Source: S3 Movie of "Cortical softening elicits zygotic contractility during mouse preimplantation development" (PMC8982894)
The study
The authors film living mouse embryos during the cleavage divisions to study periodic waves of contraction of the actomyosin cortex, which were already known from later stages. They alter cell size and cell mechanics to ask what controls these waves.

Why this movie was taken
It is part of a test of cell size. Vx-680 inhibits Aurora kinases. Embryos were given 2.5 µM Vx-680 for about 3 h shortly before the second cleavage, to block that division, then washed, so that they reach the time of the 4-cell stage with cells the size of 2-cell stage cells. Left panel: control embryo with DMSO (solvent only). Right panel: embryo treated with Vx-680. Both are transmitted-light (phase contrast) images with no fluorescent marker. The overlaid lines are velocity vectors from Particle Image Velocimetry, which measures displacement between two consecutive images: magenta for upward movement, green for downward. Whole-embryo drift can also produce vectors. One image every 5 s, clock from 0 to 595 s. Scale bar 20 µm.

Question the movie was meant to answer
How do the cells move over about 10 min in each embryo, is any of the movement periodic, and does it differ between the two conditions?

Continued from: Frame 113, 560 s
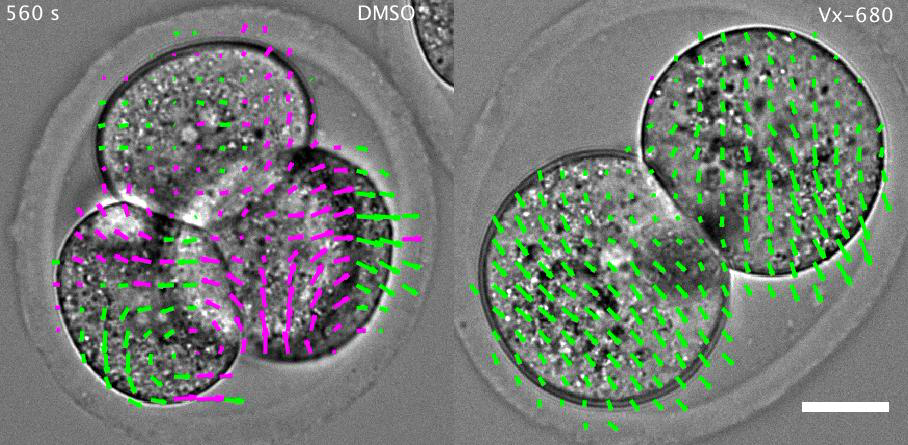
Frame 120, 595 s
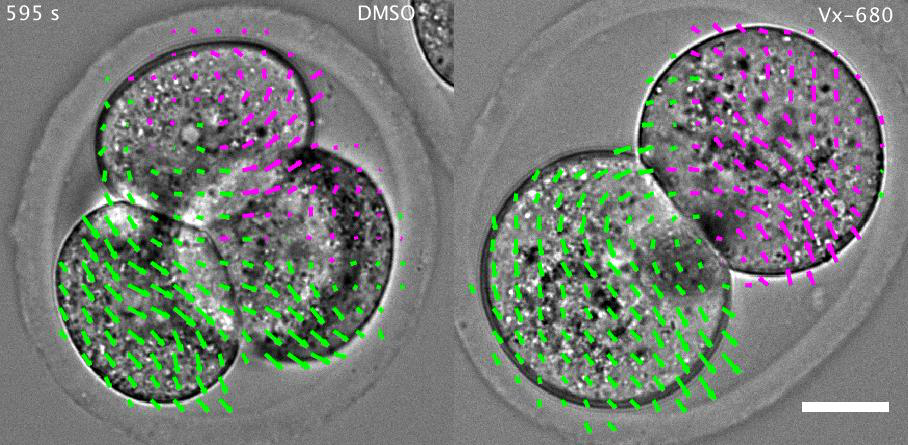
The control right-hand blastomere's flow turns through about three quarters of a circle, which is compatible with a contraction circling its cortex. Its flow, up toward the contacts at 520–535 s and outward at 560 s, bends down along the free side by 570 s and runs leftward through the middle by 580–585 s. It then jumps to down-right near the lower contact at 590 s instead of completing the turn, so this single event does not establish a circling wave. The upper cell moves up and right at 570–585 s, 70–80 s after it last did so. The lower-left cell moves up-left, then flips down-right by 590 s.

The upper-right division-blocked cell resumes a sustained rise at 580 s, 80–100 s after its broken rises, while its neighbour still descends, so drift is excluded. That neighbour's flow then curls, descending along its outer side.

Over 10 min, cells of both sizes swing by 0.5–0.9 µm and keep reversing. The large cells cycled about every 95–100 s until roughly 380 s and then lost step; the control cells mostly cycled every 65–110 s. Doubling cell size at this age therefore neither abolishes the motion nor clearly changes its period here. With one unlabelled embryo per condition and round outlines, cortical waves remain inferred.

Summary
Each blastomere is enclosed by a contractile actomyosin cortex under tension. In later-stage embryos, local myosin bursts travel around it as periodic waves; here they can only be inferred from movement. The division-blocked embryo holds two visible cells of about 56 µm, the control three smaller ones. The first motion in both was mostly whole-embryo drift, because the zona moved too. Blastomeres then swung out of step with their neighbours and beyond the zona's motion.

Each swing shifted the cell by about 0.5–0.9 µm. In the large cells, granules and free outline moved together, mainly parallel to the contact. The lower large cell moved up-left fastest near 35, 130, 230 and 330 s; its partner near 155, 255 and 355 s. After about 380 s both lost this regular swing, although their contents kept moving and the partner rose again from 580 s. The control upper cell slid side to side, rightward near 120, 220, 320, 445 and 505 s. All cells stayed round and uncompacted, and none cleaved. Local cortical contractions probably drove the swings. Rocking hinged at the contact fits poorly, because in the large cells the contact half moved more than the far pole; other bodily rotation remains possible.

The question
The movie answers it partly. Cells in both embryos move back and forth independently: at 250 s the upper-right treated cell rises while its partner is still, and at 440 s the control right-hand cell descends while the upper cell slides right. Some of this motion is approximately periodic. Both large cells cycled about every 95–100 s for three to four cycles. Among controls, the upper cell took about 100–110 s until 445 s, the lower-left mostly 65–100 s and the right-hand 65–105 s. Only the control upper cell's rhythm stands clearly above random wandering of similar smoothness; the others are weaker. The ranges overlap, which is consistent with cell size not setting the period, but one embryo per condition and few cycles cannot establish equivalence or a difference.

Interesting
1. Flow direction can turn within a cell. In the control right-hand cell (520–585 s) it passes from the contacts to the free side and back through the middle, about three quarters of a circle. At 225–260 s it turned the other way, so a circling contraction is only one option. Confidence is low. Image labelled myosin and membrane curvature in three dimensions, then inhibit myosin.

2. The treated partners may be coupled. In three successive cycles the upper-right cell's rise peaked about 25 s after its neighbour's (130/155, 230/255, 330/355 s); in the second half of the movie the two tended to move together. Contraction may push or pull through the contact, but similar independent periods could give the early order. Confidence is low. Compare joined with separated blastomeres, or weaken cadherin adhesion.

3. The large cells' swing was regular and then faded after about 380 s, while control cells kept swinging. Several contractions may compete on a larger cortex, the wave may leave the imaged plane, or the drug or altered ploidy may disturb it. Confidence is low. Score many embryos spectrally in three dimensions, and compare with cells enlarged by fusion and drug-treated cells of normal size.

